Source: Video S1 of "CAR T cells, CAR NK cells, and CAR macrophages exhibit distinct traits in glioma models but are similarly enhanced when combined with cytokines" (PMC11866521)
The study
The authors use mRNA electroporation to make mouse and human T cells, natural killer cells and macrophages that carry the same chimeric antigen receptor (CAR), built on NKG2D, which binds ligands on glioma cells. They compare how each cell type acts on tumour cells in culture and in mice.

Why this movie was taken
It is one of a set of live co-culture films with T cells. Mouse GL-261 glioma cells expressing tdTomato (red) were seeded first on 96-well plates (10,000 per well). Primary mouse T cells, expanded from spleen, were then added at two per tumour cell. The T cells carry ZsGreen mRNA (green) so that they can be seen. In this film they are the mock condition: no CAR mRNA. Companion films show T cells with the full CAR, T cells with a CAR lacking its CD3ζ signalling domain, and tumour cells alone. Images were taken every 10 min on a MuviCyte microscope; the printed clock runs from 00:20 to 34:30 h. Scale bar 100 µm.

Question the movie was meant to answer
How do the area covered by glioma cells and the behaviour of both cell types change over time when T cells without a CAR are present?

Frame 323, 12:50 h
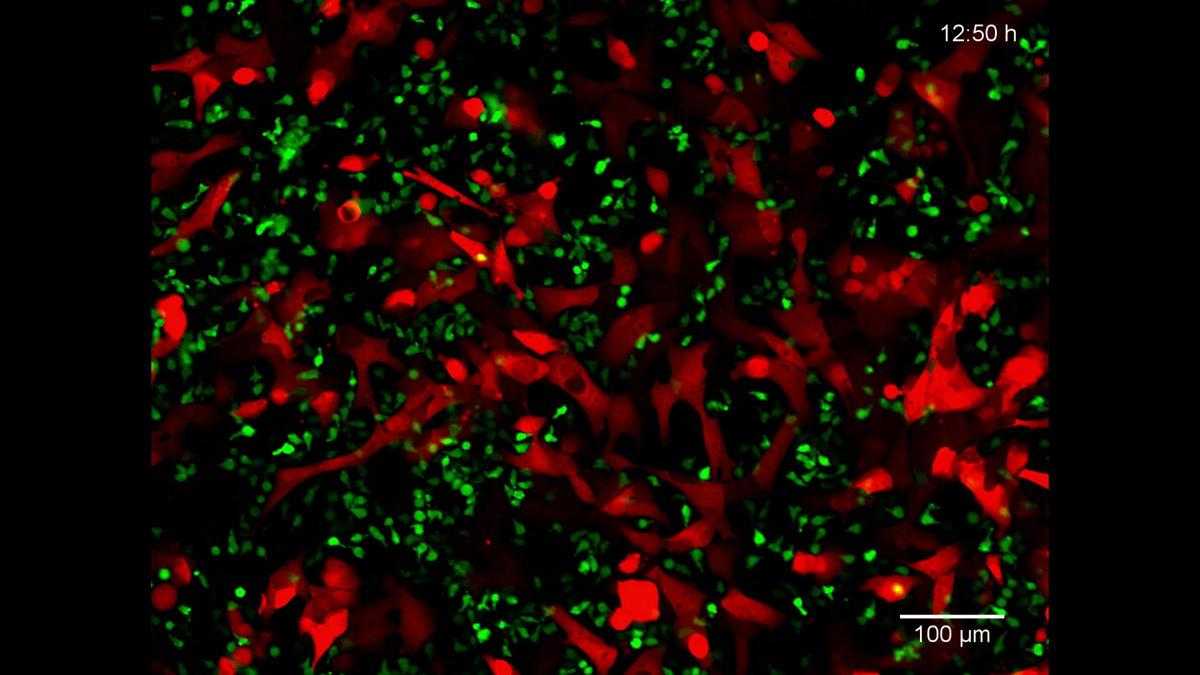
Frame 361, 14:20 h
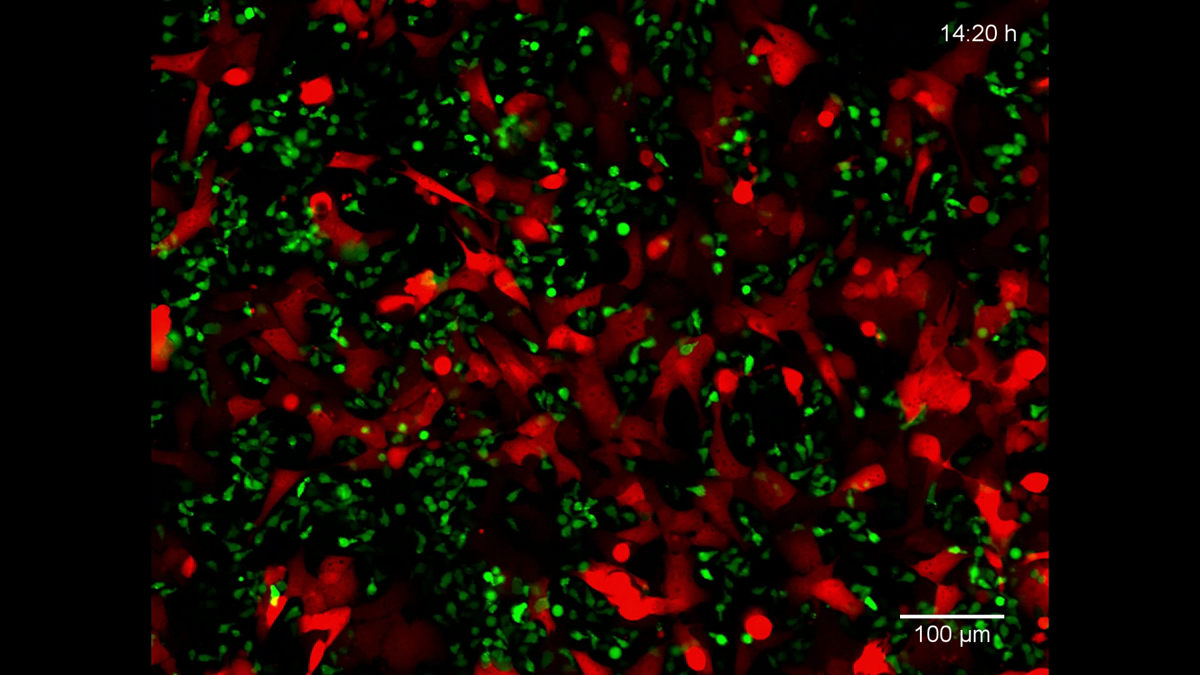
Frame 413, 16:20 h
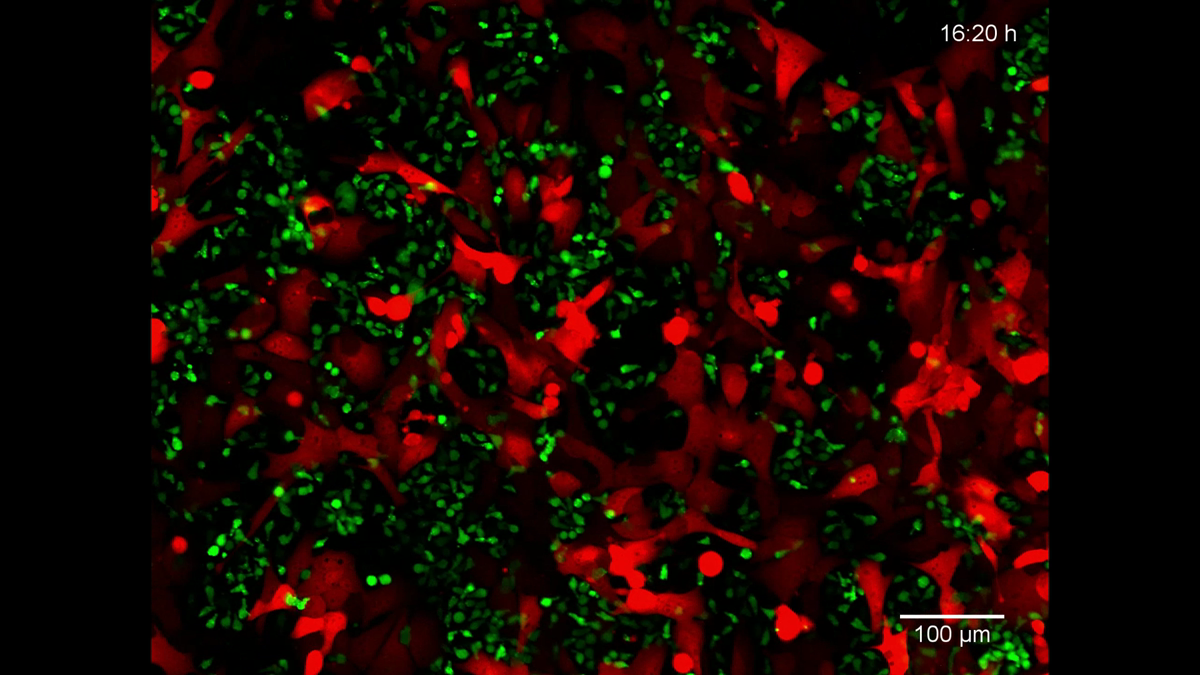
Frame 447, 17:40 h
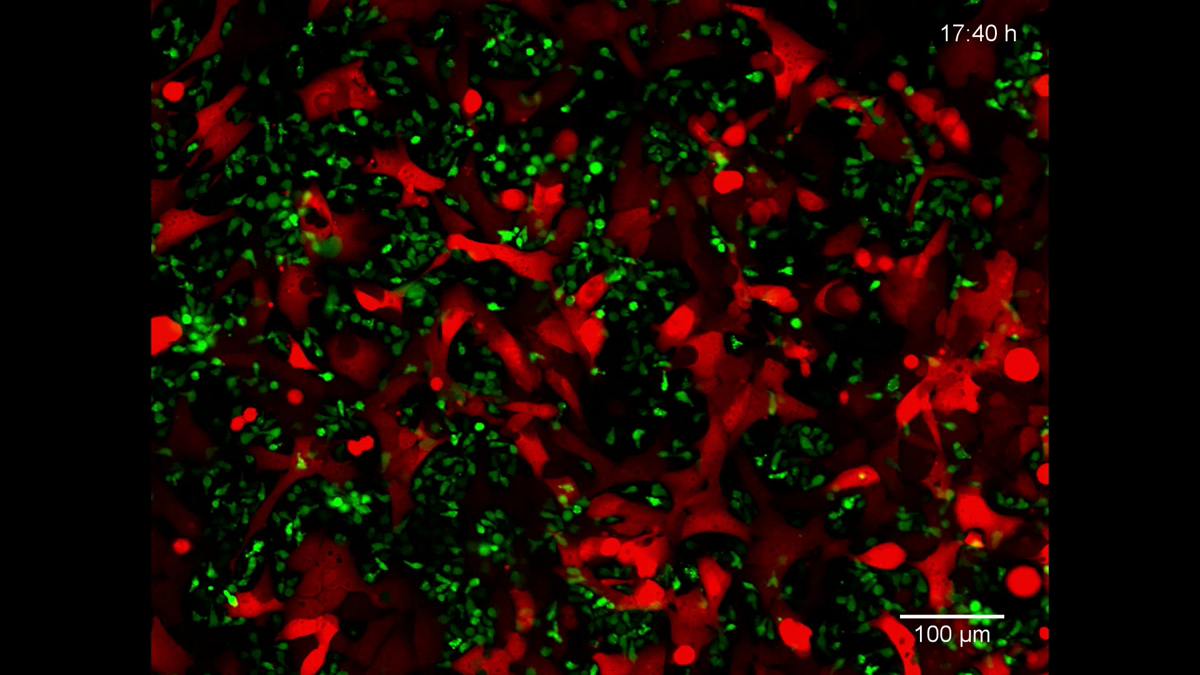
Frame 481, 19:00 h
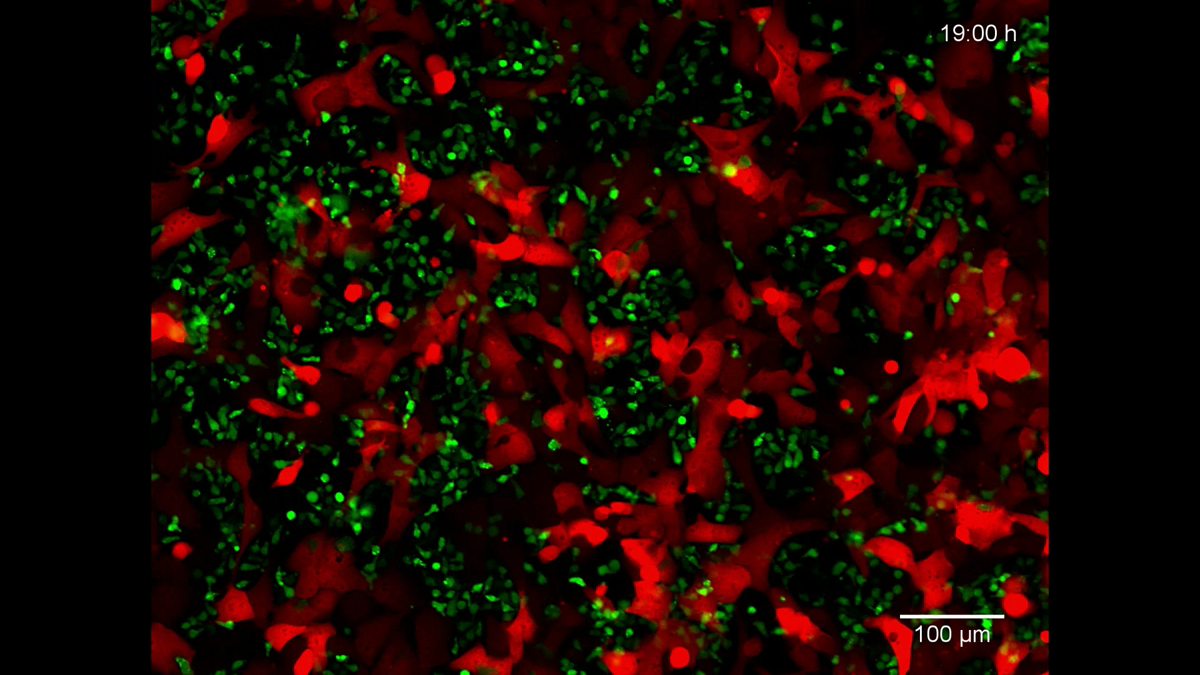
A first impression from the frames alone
A glioma cell seems to carry ZsGreen-positive spots for many hours and survive. Seen: a tumour cell at this place repeatedly shows small spots or streaks of overlapping ZsGreen and tdTomato signal, clearest at 14:00–17:50 h and again at 24:40–25:30 h, while it stays spread and changes shape. T cells elsewhere usually move off within a few frames. Inference: the glioma cell may have internalised T-cell material or a whole T cell (trogocytosis, efferocytosis or cell-in-cell), or T cells may repeatedly sit on it. ZsGreen resists acidic degradation fairly well, so engulfed label could persist. The notes do not describe this cell.

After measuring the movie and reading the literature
One T cell lingers on a glioma cell
One green T cell without a CAR appears to stay over the same living glioma cell for about six hours, moving and changing shape there, and then leaves as a compact cell, which fits a T cell crawling on or under its neighbour better than one being eaten, although the film has no depth information.

The film cannot show depth, and 10-min sampling means identity is inferred. Within those limits, half of the reported finding holds for one cell.

T cells here carry no CAR. The first reader saw one bright glioma cell that seemed to keep green T-cell material from 14:00 to 25:30 h and survive. Two T cells crawl onto its tapering end at about 13:00-14:50 and one appears to remain. From 15:00 to 21:20 green is detected over the host in 37 of 39 images, as a single spot in 34. At 21:30-21:40 it crosses the edge and stands outside as a compact green cell. In 35 of 37 steps only one green object lay within 9 px, and no step exceeded 7.1 px. Linking images 80 min apart gave runs of at most 10. Against this, stricter gates of 5-6 px break the track. The second window is separate: after 11 images without a spot, several T cells come and go.

Is it inside? It behaves like a live cell on its own course. It rounds up, flattens and becomes two-lobed, and moves 3.4 px per image relative to the host, against 1.0 px for the host's own vacuoles (34 steps each). Red is not reduced at the spot: +0.10, against +0.09 for T cells that merely pass over bright glioma cells. A true 10-20% loss of red would have read as negative in compressed synthetic images. Only 12 images allow the strict test, and single readings are noisy. I infer that it lies above or beneath the host, perhaps in a pocket. Retained, digested label is not supported for this cell.

It is not singular. Automatic tracks of 3 h or more over bright glioma cells number 17 of 2,684 here and 20 of 1,529 in the signalling-dead CAR film; the tumour-only film has no green detections. The CAR and NK films have none, but their targets are lost. Why T cells stay is untested, and T cells did not clearly move less on glioma cells than off them.

The parts of the source paper I read, with Figure 1, deal with confluence and killing and do not mention this. Lymphoid cells beneath stroma, many-hour T-cell attachment and killer cells inside tumour cells are in print. What remains is one timed example of a known kind of contact. A confocal z-stack with a T-cell surface stain would decide above, beneath or within.

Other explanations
1. A whole T cell inside the glioma cell, later released (emperipolesis). For: about 6 h stay, compact smaller form, intact exit. Against: no red gap; free motion and flattening. A thick host or shallow pocket could hide a gap. Probability 0.10.

2. Engulfed fragments or transferred membrane (efferocytosis, trogocytosis). Against: T-cell-like brightness, motion relative to the host, exit as a compact body, and none detected in the 11 images from 21:30 to 23:10. Probability 0.03 for this cell. One smaller, dimmer and more rigid object in S2 (frames 661-765, 4.8 um, relative step 1.4 px) fits this rival better but was not pursued.

3. A relay of different T cells that looks like one. For: 10-min sampling, tight-gate breaks, isolated T cells often move more than 9 px between images. Against: one candidate within 9 px in 35 of 37 steps; chance links reach at most 10 images. Probability 0.07 in window 1; it is the better reading of window 2.

4. Bleed-through or display artefact as the source of the spot: excluded; 0 green detections in 205 tumour-only images.

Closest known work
Nearest: PMC3487834 (opened): CLL cells migrating beneath a stromal layer (pseudoemperipolesis). Same: lymphoid cells lodged beneath adherent cells. Differs: leukaemic B cells, fibroblasts, bulk count at 5 h. What is left as new is only one timed example with CAR-less T cells over a glioma cell, with above or beneath unresolved.

PMC4011687 (opened): CTLs attached to primary keratinocytes for a mean of about 21 h before apoptosis. Same: stays of many hours in time-lapse. Differs: antigen-specific, normal skin cells, ends in death.

PMC3824662 (opened): killer cells inside tumour cells in a vacuole; its introduction says internalised cells may be released intact, though most die. Differs: a vacuole and death of the killer cell; neither is seen here.

PMC9489212 (abstract only): tumour cells inside tumour cells under immune attack; a different partner.

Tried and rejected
Repeated frames were removed. First detector gave no output and was replaced. The single-peak tracker follows other cells after frame 547 and is mixed before about frame 375; those rows were not used. The red-gap test was unsafe at first, because compression raises red under green; it was calibrated with synthetic spots and compared with short-stay T cells. Focus jitter: global sharpness stayed at 0.53-0.58 while the spot alternated, so local shape or height is likelier. Results against a wider claim: mid-film isolated spots step 7.8 px on red v 8.6 off; late 9.2 v 6.4, so glioma cells are not shown to hold T cells. Track breaks at gates of 5-6 px. CAR and NK films cannot serve as dwell controls because targets are lost.

